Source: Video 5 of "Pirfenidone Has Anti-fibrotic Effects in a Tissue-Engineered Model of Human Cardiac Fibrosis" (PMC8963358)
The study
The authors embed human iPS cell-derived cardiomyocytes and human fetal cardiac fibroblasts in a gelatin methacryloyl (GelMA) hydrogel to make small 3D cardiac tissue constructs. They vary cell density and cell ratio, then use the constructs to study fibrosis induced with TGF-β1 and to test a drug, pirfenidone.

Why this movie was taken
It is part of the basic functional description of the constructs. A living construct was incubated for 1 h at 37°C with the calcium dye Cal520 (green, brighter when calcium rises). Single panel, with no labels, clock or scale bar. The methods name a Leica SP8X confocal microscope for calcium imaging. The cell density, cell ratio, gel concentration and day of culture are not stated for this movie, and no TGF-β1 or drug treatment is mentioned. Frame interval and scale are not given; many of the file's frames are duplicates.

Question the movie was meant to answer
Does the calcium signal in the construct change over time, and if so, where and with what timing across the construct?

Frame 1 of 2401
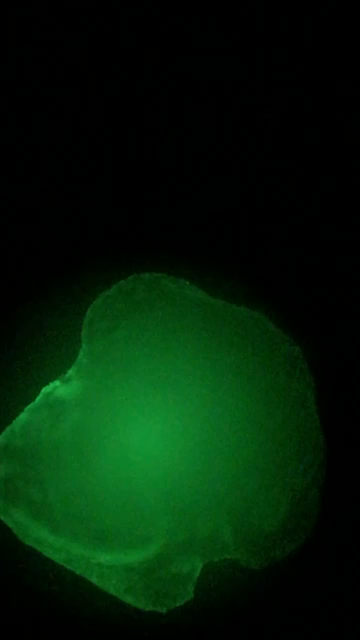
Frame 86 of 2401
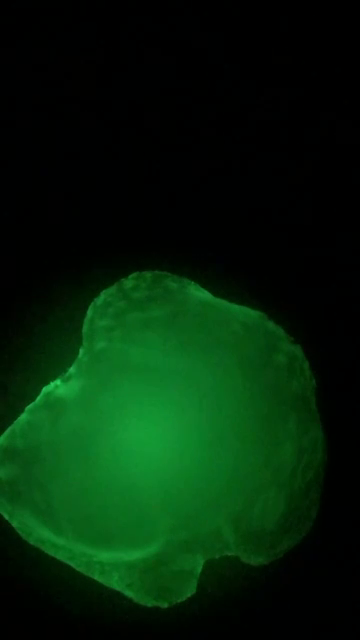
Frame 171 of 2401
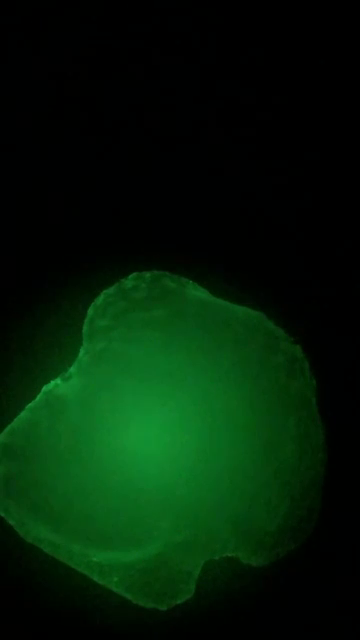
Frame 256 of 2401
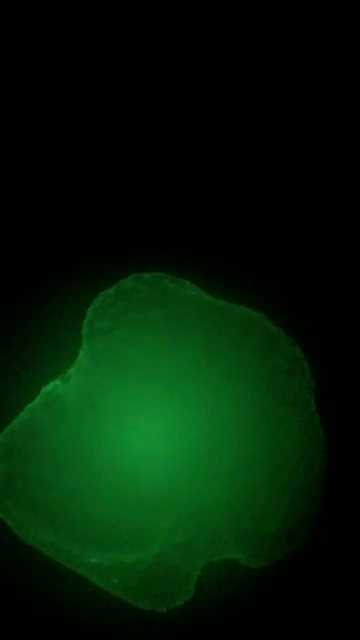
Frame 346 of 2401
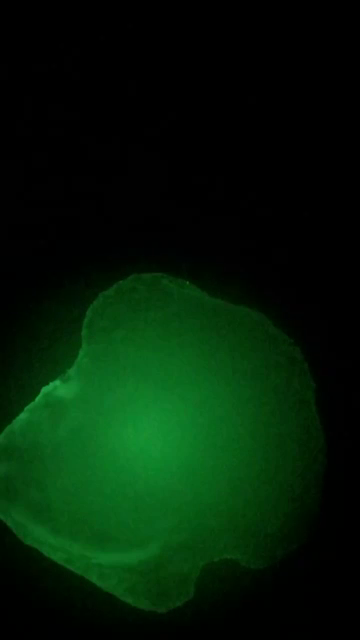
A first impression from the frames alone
The first-firing fold pulls inward only as its own calcium is past its peak. Seen in the kymograph: in each of seven beats the fold brightens abruptly, but its outer edge stays flat or dips very slightly outward, then moves inward from about 50-60 frames and is farthest in at about 120-140, while the band is dimming. The margin by the notch moves within about 10 frames, so the delay is local. Established: shortening follows calcium in cardiomyocytes, and stronger or later segments can stretch early ones. Inference: the early fold may contract against stiff gel without shortening, or be held or stretched by other tissue and then dragged in when late regions pull. Out-of-plane curling of the fold could also time its edge.

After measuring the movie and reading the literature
Early-firing fold shortens sideways, then swings inward
In one beating lab-grown heart tissue, part of the fold that fires first shortens promptly along its own edge, and its later inward swing largely follows a movement of the whole piece, so the apparent delay is mostly a matter of viewing direction.

The limits come first. This is one construct, six full beats, a single plane and no force measurement. Tilt in depth, and the cause of the later swing, cannot be tested here.

The first reader saw that the fold which lights up first has an edge that moves inward late, and suggested that it contracts without shortening, or is held and then dragged. The edge timing is real. The edge is flat or slightly outward at first, starts inward around 45-58 frames after calcium half-rise, and is innermost around 112-130, whereas fold calcium peaks at 54. Two edge definitions agree.

Two parts of the reading fail. First, the lag is not local. The lobe, bottom-right, top and top-right margins share it, and the top moves outward while the fold moves inward, as when a whole piece is displaced. A rigid motion fitted only to the distant top and right margins matches the fold edge's time course in six of six beats (r about 0.997) and gives 59-64% of its size; other fits give 54-71%. The rest is deformation. The notch is the early exception.

Second, the fold is not silent early on. Texture followed along the margin shows that a 67 px stretch shortens by about 3% in six of six beats, with its minimum at 55-80, always before the edge is innermost; three reference frames agree, and an imposed 2 px shift was recovered to within 0.12 px. This motion is nearly parallel to the edge, so a pixel line across the edge cannot see it. The claim must stay narrow: shortening is in the half nearest the crop (six of six), while the lobe-side half shows no consistent change and patches on the inner ridge show no prompt slide.

Is the fold then dragged and re-stretched by later tissue? The body swing partly supports dragging. Re-stretch is weakly supported: length returns while fold calcium is still about 45% of peak, and the top margin lengthens early in six of six beats. But the fold does not exceed its starting length, and the top margin did not shorten while the fold lengthened. Ordinary relaxation is enough.

The paper uses the movie only to show coupling; the passages searched, Figures 1 and 2 and the supplement contain no regional motion analysis. The other four movies have no calcium signal. Early shortening then re-lengthening is established in asynchronous hearts (also), and motion tracking in optical mapping is established too. What remains is a modest new instance of known mechanics.

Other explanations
1. Fold contracts against stiff gel without shortening: against, crop-side half shortens in 6 of 6 beats; for, the lobe-side half of the fold shows no consistent shortening, so this could hold for that half. About 8% likely for the fold as a whole.
2. Active re-stretch of the fold by later-firing tissue: for, calcium half-rise is later at the top (+22) and neck (+28); length is regained by about +145 with fold calcium still about 45% of peak at +140; the top margin lengthens early, as pre-stretch would look. Against, length at +135 to +155 equals that at +5 to +15 (difference -0.6 to +0.5 px over 6 beats), with no overshoot, and the top margin did not shorten as the fold lengthened. Ordinary relaxation suffices. About 20% as a contributor. The needed tests (force, pacing from the other side, blebbistatin) cannot be run on this movie.
3. Out-of-plane tilt or curling times the edge or mimics shortening: not testable in a single-plane movie. About 25% as a contributor.
4. Edge-finding, brightening or codec artefact: against, two edge definitions agree and opposite margins move consistently. About 3%.

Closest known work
Nearest: PMC4512705 (passages opened): in asynchronous hearts, early-activated regions shorten and are then stretched as late regions contract, and late regions are pre-stretched. Same: order of early shortening then re-lengthening. Differs: pressurised ventricle, known activation; here there is no lengthening beyond the start. Left as new: only that part of a human cardiac GelMA construct shows the first half of that sequence.
PMC10716988 (passages opened): early shortening then systolic rebound stretch in single-ventricle patients and simulation; same pattern, different system.
PMC6224482 (passages opened): marker-free tracking of rigid and non-rigid motion in optical mapping of contracting hearts; the known remedy for fixed-pixel errors. Hearts and simulations, not GelMA.
PMC7381987 (passages opened): hiPSC-CM and cardiac fibroblast tissues with calcium, force and voltage maps; no regional strain in the passages read.
PMC9172765: title and abstract opening only; passage search gave no match.

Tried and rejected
A first automatic contour missed the notch side and was replaced by a seeded, gradient-refined outline. Bright specks in the lobe fade into other texture at the upstroke and the tracker jumps. 2D patches in the fold were unreliable against dim resting frames (foldB about 7 px off), so 1D tracking along the fold against bright frames was used, with synthetic calibration, then per beat, per depth and with three reference frames. Uniform rigid-plus-strain fit failed. My earlier use of the top margin as a quiet control was withdrawn: it lengthens early in 6 of 6 beats. The claim that the whole fold shortens was narrowed to its crop-side half. First analysis of Videos 3-4 crashed and was rerun.

